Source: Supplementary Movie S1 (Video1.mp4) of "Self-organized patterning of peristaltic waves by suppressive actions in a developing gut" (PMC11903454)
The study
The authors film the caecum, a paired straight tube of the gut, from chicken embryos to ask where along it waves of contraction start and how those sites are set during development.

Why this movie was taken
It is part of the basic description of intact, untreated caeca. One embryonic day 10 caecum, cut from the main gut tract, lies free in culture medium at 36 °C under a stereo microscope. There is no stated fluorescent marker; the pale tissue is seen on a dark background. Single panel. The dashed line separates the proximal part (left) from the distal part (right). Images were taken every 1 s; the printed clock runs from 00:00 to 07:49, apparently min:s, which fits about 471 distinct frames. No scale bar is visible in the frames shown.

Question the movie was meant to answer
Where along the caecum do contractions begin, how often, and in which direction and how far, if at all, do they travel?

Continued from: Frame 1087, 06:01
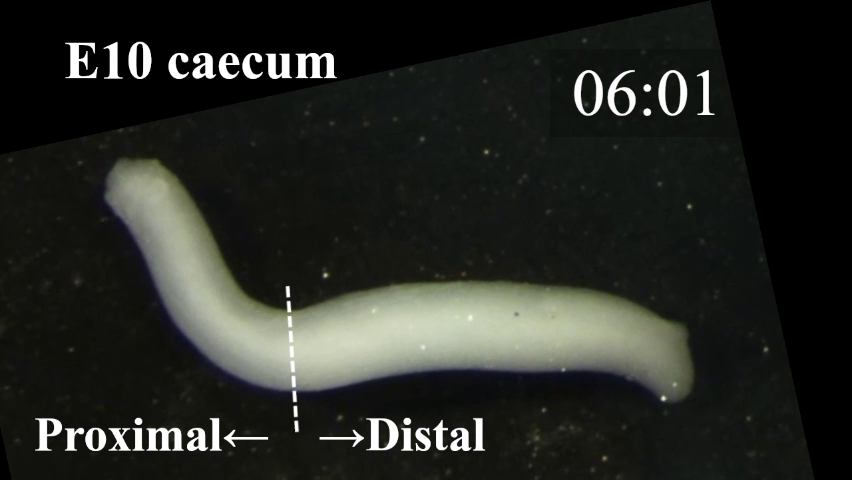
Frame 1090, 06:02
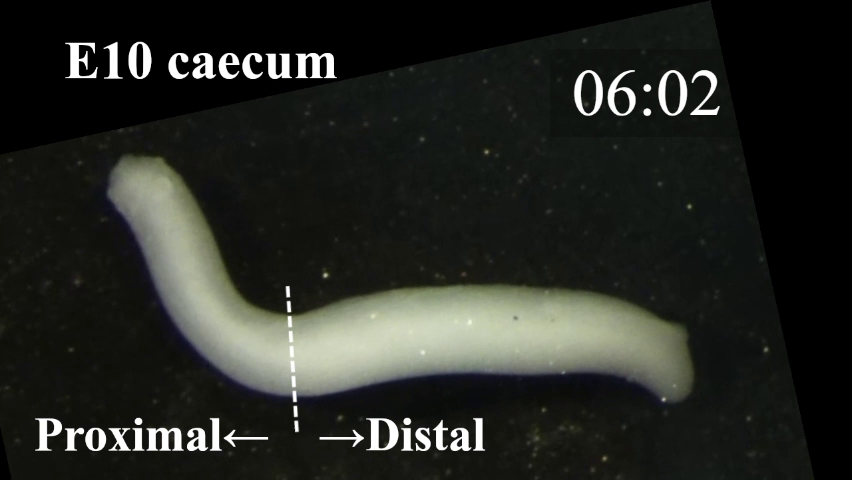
The muscle in the curve of the proximal arm starts a fifth contraction, ending the rest abruptly. A first narrowing of about 2% appears there at 06:01 and deepens to 6–7% within one second, a little over two-thirds of the way from the cut end to the boundary. The wall under the cut end and at the boundary keeps its width, so this origin lies between P1 and P3. The cut end is pushed slightly outward and the bend the opposite way, probably because circular shortening squeezes the soft arm lengthwise toward both ends.

The distal body and its surface spots sink with the bend without narrowing, while the hook stays put, so the body is probably being carried passively. Surrounding specks do not move, which rules out a shift of the view.

This onset follows the last by only about 31 s. Because a different site has fired, it does not show that P1 recovers faster than a minute, but it does show that the proximal region as a whole can start contractions sooner than that. No travelling ring is visible yet.

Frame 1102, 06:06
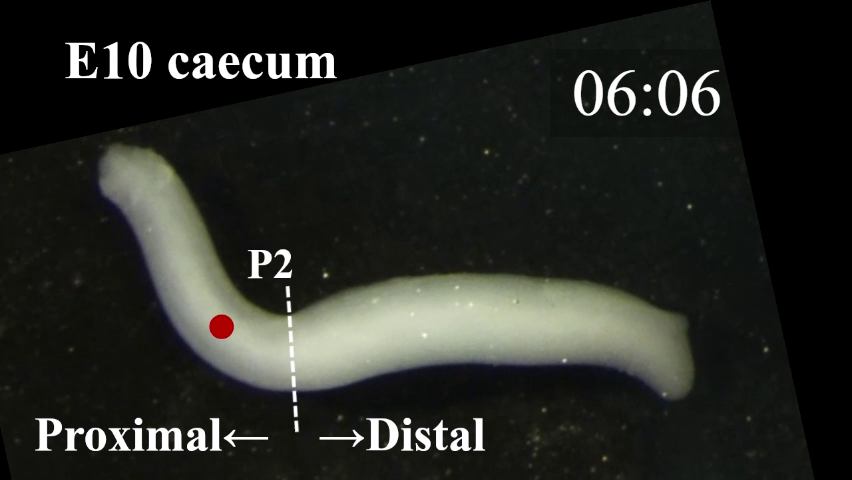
The proximal muscle has fired from a third site, and its shortening is probably spreading both ways. The authors mark P2 at 06:03, in the arm's curve between P1 and P3. The cut end moves further outward through 06:06 and the arm below it slims, while the wall at the boundary narrows by roughly 5%, mostly after 06:04. The bend is pushed outward first, then its outer wall draws in, as expected if shortening reaches it from nearby.

The distal body lifts and its surface spots ride higher than its edges, but its width holds, so it is probably being bent and rolled passively. No waist has yet moved along it.

The roughly 32 s gap therefore does not show that P1 recovers faster than a minute, because a different site fired. The last P1 wave must have crossed P2 on its way to the boundary, so muscle here can re-excite within about half a minute. Slower repeats at one site may thus reflect pacemaking rather than muscle refractoriness.

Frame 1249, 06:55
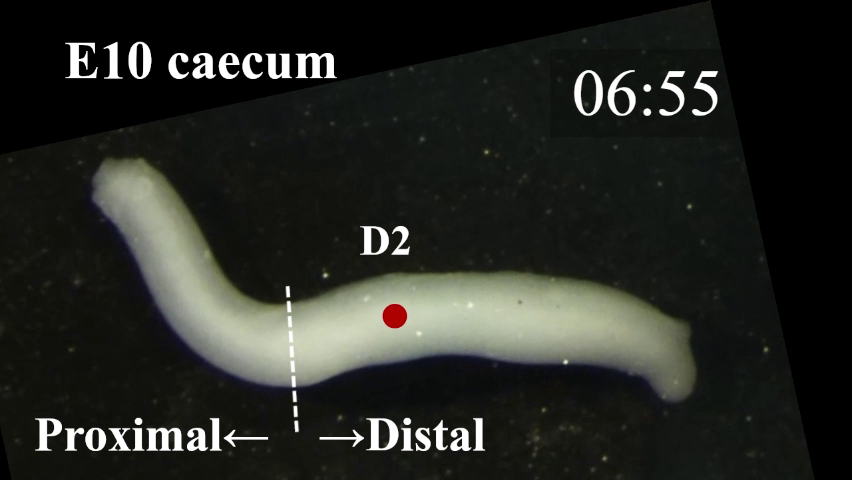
The first P2 wave travels deep into the distal body, a second P2 contraction follows but stops at the boundary, and distal muscle then starts a two-way contraction at D2. The first ring crosses the boundary at about 06:06 and reaches just past the middle of the distal body by 06:20, where it halts at about 10% and fades, leaving about 3% of narrowing.

The second P2 contraction begins at 06:19, about 17 s after the first and slightly nearer the cut end. It runs both ways: to the cut end by 06:22, and to the boundary by about 06:25. The distal wall beyond then keeps its width, so this is the only proximal wave not to cross. The distal muscle had contracted just 17–18 s earlier, a pause after which arm muscle could fire again, so the distal side probably recovers more slowly; the wider tube or its distension could also block the spread.

After quiet at 06:39 and 06:47, the wall at D2 narrows from 06:49. By 06:55 one front has run most of the way to the boundary and another tipward along the body. After this pause D2 is unlikely to be a delayed P2 wave, so the distal caecum probably has an initiating site here as well as D4. The arm ahead is widened by 1–3% and the cut end pushed out, probably passively.

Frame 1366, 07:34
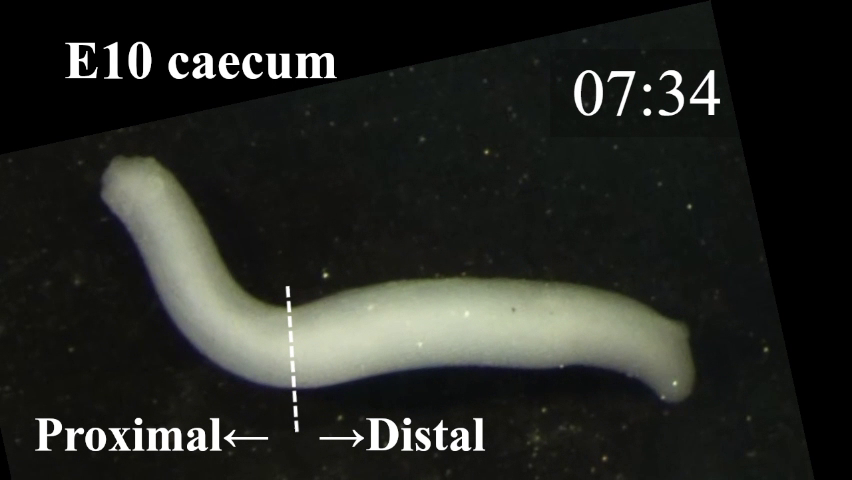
The D2 contraction runs from the distal caecum back through the whole proximal arm, while the blind tip starts a separate, much slower contraction. D2's boundary-side front crosses the boundary at about 06:56 and reaches the cut end by 07:05, pushing it outward: the one clear wave from distal to proximal. The boundary can therefore be crossed in either direction. Its other front moves tipward across surface spots that hardly shift along the tube, halts just past the middle of the distal body at about 07:00, and leaves 3–4% of narrowing there.

The hook slims by 06:57 and the authors mark D5 there at 06:58, while the D2 front is still mid-body, so the tip muscle probably reached threshold independently; stretch from D2 remains possible. The D5 front creeps out of the hook, passes the wall before it at about 07:10–07:23, and by 07:33 stands about 65% of the way along the distal body. It moves several times more slowly than the D2 front.

The two fronts never meet, because D2 has stalled long before D5 comes near. The stretch between them stays wide, so mutual annihilation does not explain their failure. The muscle there is probably poorly coupled or poorly excitable. Meanwhile the distal body sinks back and the cut end returns toward it.

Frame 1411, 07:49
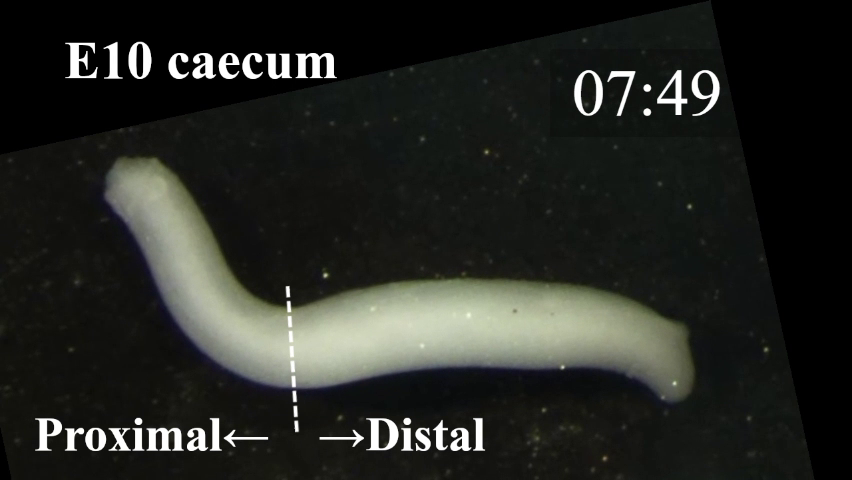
The muscle returns almost to rest, and the slow contraction from the tip fades without entering the near half of the distal body. The shallow indentation from D5 smooths out over these 15 s at about 65% of the way along the body, and no narrowing follows nearer the boundary. Just past the middle of the body, where the tipward waves halted, the wall stays about 2–3% narrower than before, probably slow relaxation or lasting tone. The cut end keeps creeping toward the distal side while its wall slowly regains width, which fits slow relaxation and not a new contraction.

The recording holds six proximal and four distal onsets in under eight minutes, at irregular intervals. Five of the six proximal waves crossed the boundary and one D2 wave crossed it the other way, but waves from the boundary side stopped by the middle of the distal body and waves from the tip side stopped short of it. The two P2 contractions began at slightly different places, so each label denotes a zone and not a fixed point. The isolated caecum therefore probably holds several competing pacemaking areas on either side of a stretch that visible contraction did not cross.

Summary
The isolated E10 caecum generates its own contractions. Circular muscle narrows the tube by 5–10%, probably as calcium rises and excitation passes between coupled cells, and then relaxes. At 00:00 the body was at rest, but the tip was probably still relaxing from an earlier contraction. The muscle near the cut end fired first, at P1 (00:14); the wave crossed the boundary and died a quarter of the way along the distal body. P3, beside the boundary, fired at 02:08 and spread to the cut end and about a third of the way along the distal body.

Distal muscle then contracted at D4 (02:52 and about 03:15). The first wave spread slowly toward both the boundary and the tip, the second visibly only toward the boundary. P1 fired again at 04:23, with a wave reaching about a third of the distal body, and at 05:30, with one reaching the middle. P2 fired at 06:01, spreading to the cut end and to the mid-distal body. It fired again at 06:19, and that wave stopped at the boundary.

D2 fired at 06:49; one front ran back through the whole proximal arm by 07:05, and the other stopped mid-distally. D5, in the tip, began by 06:57 and crept toward the boundary until about 07:33. By 07:49 the caecum was almost at rest. During proximal contractions the cut end was pushed outward and the distal body was probably bent passively.

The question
Where and how often: the authors' marks and the measured narrowing agree on six proximal onsets (P1 three times, P2 twice, P3 once) and four distal (D4 twice, D2, D5). That is one every 47 s on average, irregularly. Labels denote zones along the tube.

Direction: P1, beside the cut, sent waves tipward. P2, P3 and D2 sent fronts both ways, and so did the first D4 contraction. In chick caeca bidirectional waves predominate at E8 and unidirectional ones become more frequent by E12 (PMC8874353); this E10 caecum shows many of the former.

Reach: five of six proximal waves crossed the boundary, and D2 crossed it in reverse. Tipward waves from P1, P2, P3 and D2 ended about 25–55% of the way along the distal body, later ones further. Boundary-ward waves from D4 and D5 ended at about 60–65%. No visible contraction crossed the stretch between, so no proximal wave reached the tip.

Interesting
1. The mid-distal body stops waves from both sides. The fronts did not annihilate each other, because they never met there. I am confident of the visible pattern in this one caecum, but not of the cause: weak coupling, low excitability, or excitation without shortening. Calcium imaging would separate the last; electrical pacing and connexin staining the others.

2. The second P2 wave, 17 s after the first, crossed the arm but stopped at the boundary. Distal muscle may recover more slowly than proximal muscle, or the widening tube may be harder to excite. Confidence is moderate, from one event. Paired stimuli at different intervals on each side would measure refractoriness.

3. Waves slow in steps: in the near half of the distal body they run at about half the arm's speed, and near the tip several times slower still. Distal sites can start contractions as well, and in the same study most cut pieces of an E12 caecum, proximal and distal, contract repeatedly on their own. Pacing is therefore probably widespread, and conduction and local rate decide who leads. D5 began while D2 was still active, so stretch from D2 is not excluded. Isolated E10 tips, gentle distension and tetrodotoxin would test self-pacing, stretch and neural input.

